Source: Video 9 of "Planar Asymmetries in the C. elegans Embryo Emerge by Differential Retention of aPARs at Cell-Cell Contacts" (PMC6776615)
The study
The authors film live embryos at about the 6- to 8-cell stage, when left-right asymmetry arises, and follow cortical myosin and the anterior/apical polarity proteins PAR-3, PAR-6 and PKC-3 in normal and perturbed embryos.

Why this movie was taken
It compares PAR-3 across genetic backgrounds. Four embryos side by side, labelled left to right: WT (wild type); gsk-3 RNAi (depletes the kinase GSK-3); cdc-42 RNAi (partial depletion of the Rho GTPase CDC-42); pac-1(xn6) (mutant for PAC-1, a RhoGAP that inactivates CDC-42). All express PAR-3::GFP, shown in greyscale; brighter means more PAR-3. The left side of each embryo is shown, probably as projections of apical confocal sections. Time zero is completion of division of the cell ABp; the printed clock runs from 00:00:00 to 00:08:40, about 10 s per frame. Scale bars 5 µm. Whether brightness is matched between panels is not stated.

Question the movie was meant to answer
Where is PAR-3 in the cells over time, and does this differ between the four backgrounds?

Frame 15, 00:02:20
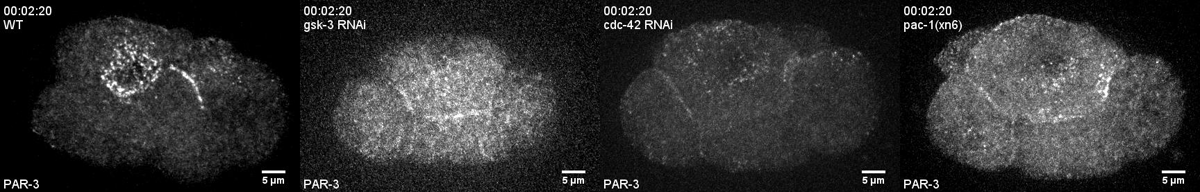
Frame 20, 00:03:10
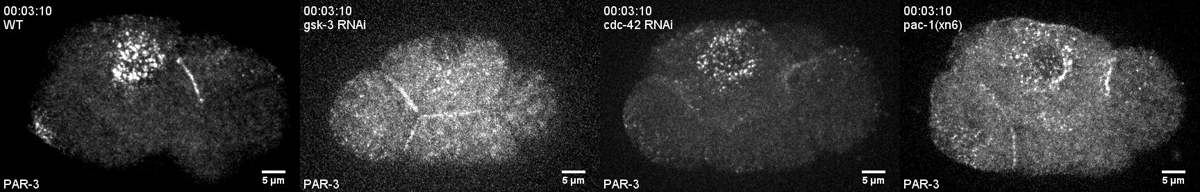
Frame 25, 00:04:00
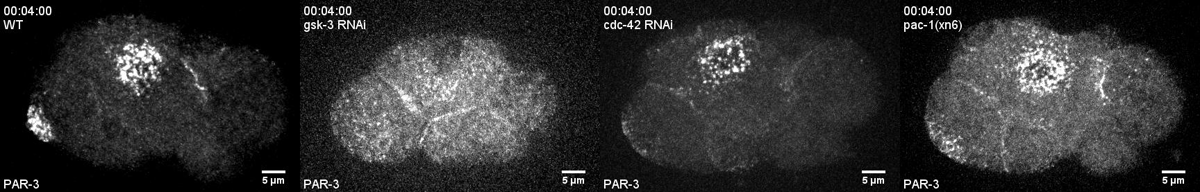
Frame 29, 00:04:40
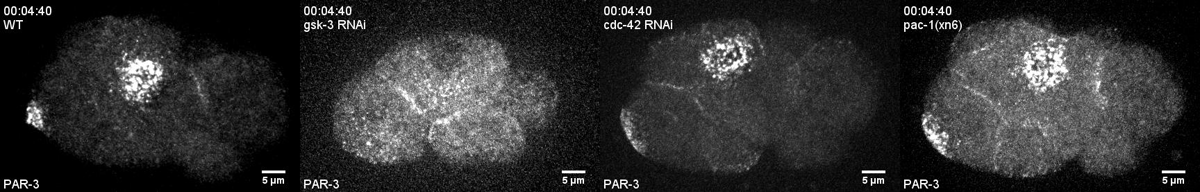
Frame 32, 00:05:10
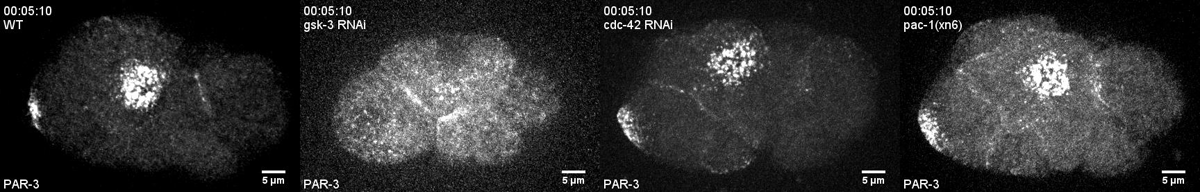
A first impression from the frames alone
Contact PAR-3 and apical PAR-3 alternate: lines are strong when the patch is absent or open and weak when it is compact. Seen: in wild type the posterior contact line consolidates while the ring is loose (frames 9-18), fades as the patch tightens (frames 23-30), and a faint arc may reappear behind the dispersed clusters at frame 53. In pac-1 the posterior line fades while the patch is compact, and borders behind and above ABpl strengthen once the patch opens (frames 47-53). After cdc-42 depletion ABpl is outlined just after division (frames 1-6) and again around the dispersing patch (frames 44-53). The notes treat the two pools as separate; the new reading is that they may be in antiphase. Inference: they share a limited supply, or a cell-cycle signal switches PAR-3 between clustered apical and contact states. Tilting of borders could produce part of this.

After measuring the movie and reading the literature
Contact and apical PAR-3 do not alternate
In both wild-type worm embryos measured at 10-s steps, PAR-3 at the rear border of the cell ABpl rose together with the PAR-3 patch on the cell surface, peaked when the patch was already compact, then faded and did not clearly return when the patch opened, so the two pools do not simply alternate.

The proposal was that PAR-3 at ABpl's borders and PAR-3 in its apical patch alternate. The decisive tests, membrane-normalised 3D levels and photoconversion, cannot be run on these movies, so cause stays untested.

Part of the observation is real. In wild type the ABpl-P2 line is bright while the ring is loose and fades while the patch is tight. In the one pac-1 embryo the border above ABpl brightens as the patch disperses (0.04 to 0.34), and after cdc-42 depletion the cell is outlined late.

Antiphase fails where it can be measured. In 2 of 2 wild-type embryos filmed at 10 s, line and patch rise together (r=+0.85, +0.83), the line peaks when the patch is already compact (frames 20 and 25; compact from 19 and 17), and it does not clearly return when the patch opens. A third wild-type embryo at 1-min steps is equivocal about return. In cdc-42 RNAi the posterior line decays before any patch exists, and the anterior line is strongest when the patch is near maximal. In gsk-3 RNAi, with no patch, the anterior line still rises and falls. Against this reading, the whole-record correlation is negative in three of four embryos measured (-0.25 to -0.56), mainly because early lines precede the patch and WT lines fall as it grows.

A sequential account fits better: PAR-3 is retained at the contact until ventral movement, while flow builds the patch. PAR-6 and PKC-3 at the same wild-type border, in other embryos, fall over the same minutes, so the fall need not be a PAR-3 switch. For the late pac-1 upper line, the pac-1 PAR-6 movie shows ABpl rounding and the same border sharpening, 0.28 to 0.89 by frame 53. The rounding is seen; that it causes the PAR-3 brightening is inferred. This does not extend to the posterior pac-1 border, where PAR-6 stays roughly level while PAR-3 falls and weakly returns.

The source paper already plots the contact fall and the medial rise and fall (Fig 3B, 3D, 5D). Its Fig S5A shows a strong line beside a compacting patch, and S5B shows the late pac-1 lines without comment. Those late lines, in one pac-1 and one cdc-42 embryo, are the only residue. A PAR-3 stack with a membrane marker through ABpl mitosis in pac-1 would settle them. Limited supply and a PAR-3 switch are not supported, though a late mitotic recruitment in pac-1 is not excluded.

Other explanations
1. Limited supply or direct contact-to-patch transfer: about 8%. For: WT f20-33 and the negative whole-record r in 3 of 4 embryos. Against: rise together and fall together in 2 of 2 WT; posterior lines largely decay before any patch in cdc-42 and pac-1; cdc-42 anterior line strongest at maximal patch; gsk-3 lines fade with no patch.
2. Cell-cycle switch between clustered and contact states: about 10%. For: cdc-42 outline after division and when the patch opens; late pac-1 upper and posterior lines, the posterior one not matched by PAR-6. Against: no clear return in 2 of 2 WT at 10 s; MS-E line beside dense MS clusters in Video 10 frames 13-21 and C-P3 line in Video 11 frames 15-28.
3. Border tilt as sole cause of the early fall: about 5%. PAR-6 and PKC-3 fall similarly in WT, but shared real loss fits equally; the pac-1 posterior border speaks against it. The paper shows that contact shortening (Fig 7E).
4. Bleaching: about 2%. WT cytoplasm falls 66 to 42 while normalised line contrast falls about 4-fold and the patch grows.

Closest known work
PMC6776615 (source, opened) is nearest: same contact fall and medial rise, read as retention then advection. Left as new: only the late lines as the patch opens in one pac-1 and one cdc-42 embryo, shown in S5B for pac-1 but not discussed.
PMC6524966 (passages opened): neuroblast Par cap assembles by flow and disperses at anaphase; no contact pool.
PMC11383301 (passages opened): PAR-3 oligomer dynamics in the C. elegans zygote; no cell contacts.
Search summaries only: PMC7211019 (cell-cycle Par condensation), PMC4998004 and PMC2885938 (aPKC shifts Par3/Baz from apical domain to junctions in fly epithelia).

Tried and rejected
Automatic cdc-42 tracing in frames 48-53 lands on patch clusters, so its late r=-0.73 with patch total is discarded. The hand-placed cdc-42 right-outline segment missed the curved border and is noisy. pac-1 null region in a check is contaminated late; the first a check null is contaminated at frames 39-48. Video 11 Rg includes neighbouring patches and is unusable. The Video 5 posterior value at frame 41 is probably a search miss. Late cell identities are inferred, not lineage-traced.

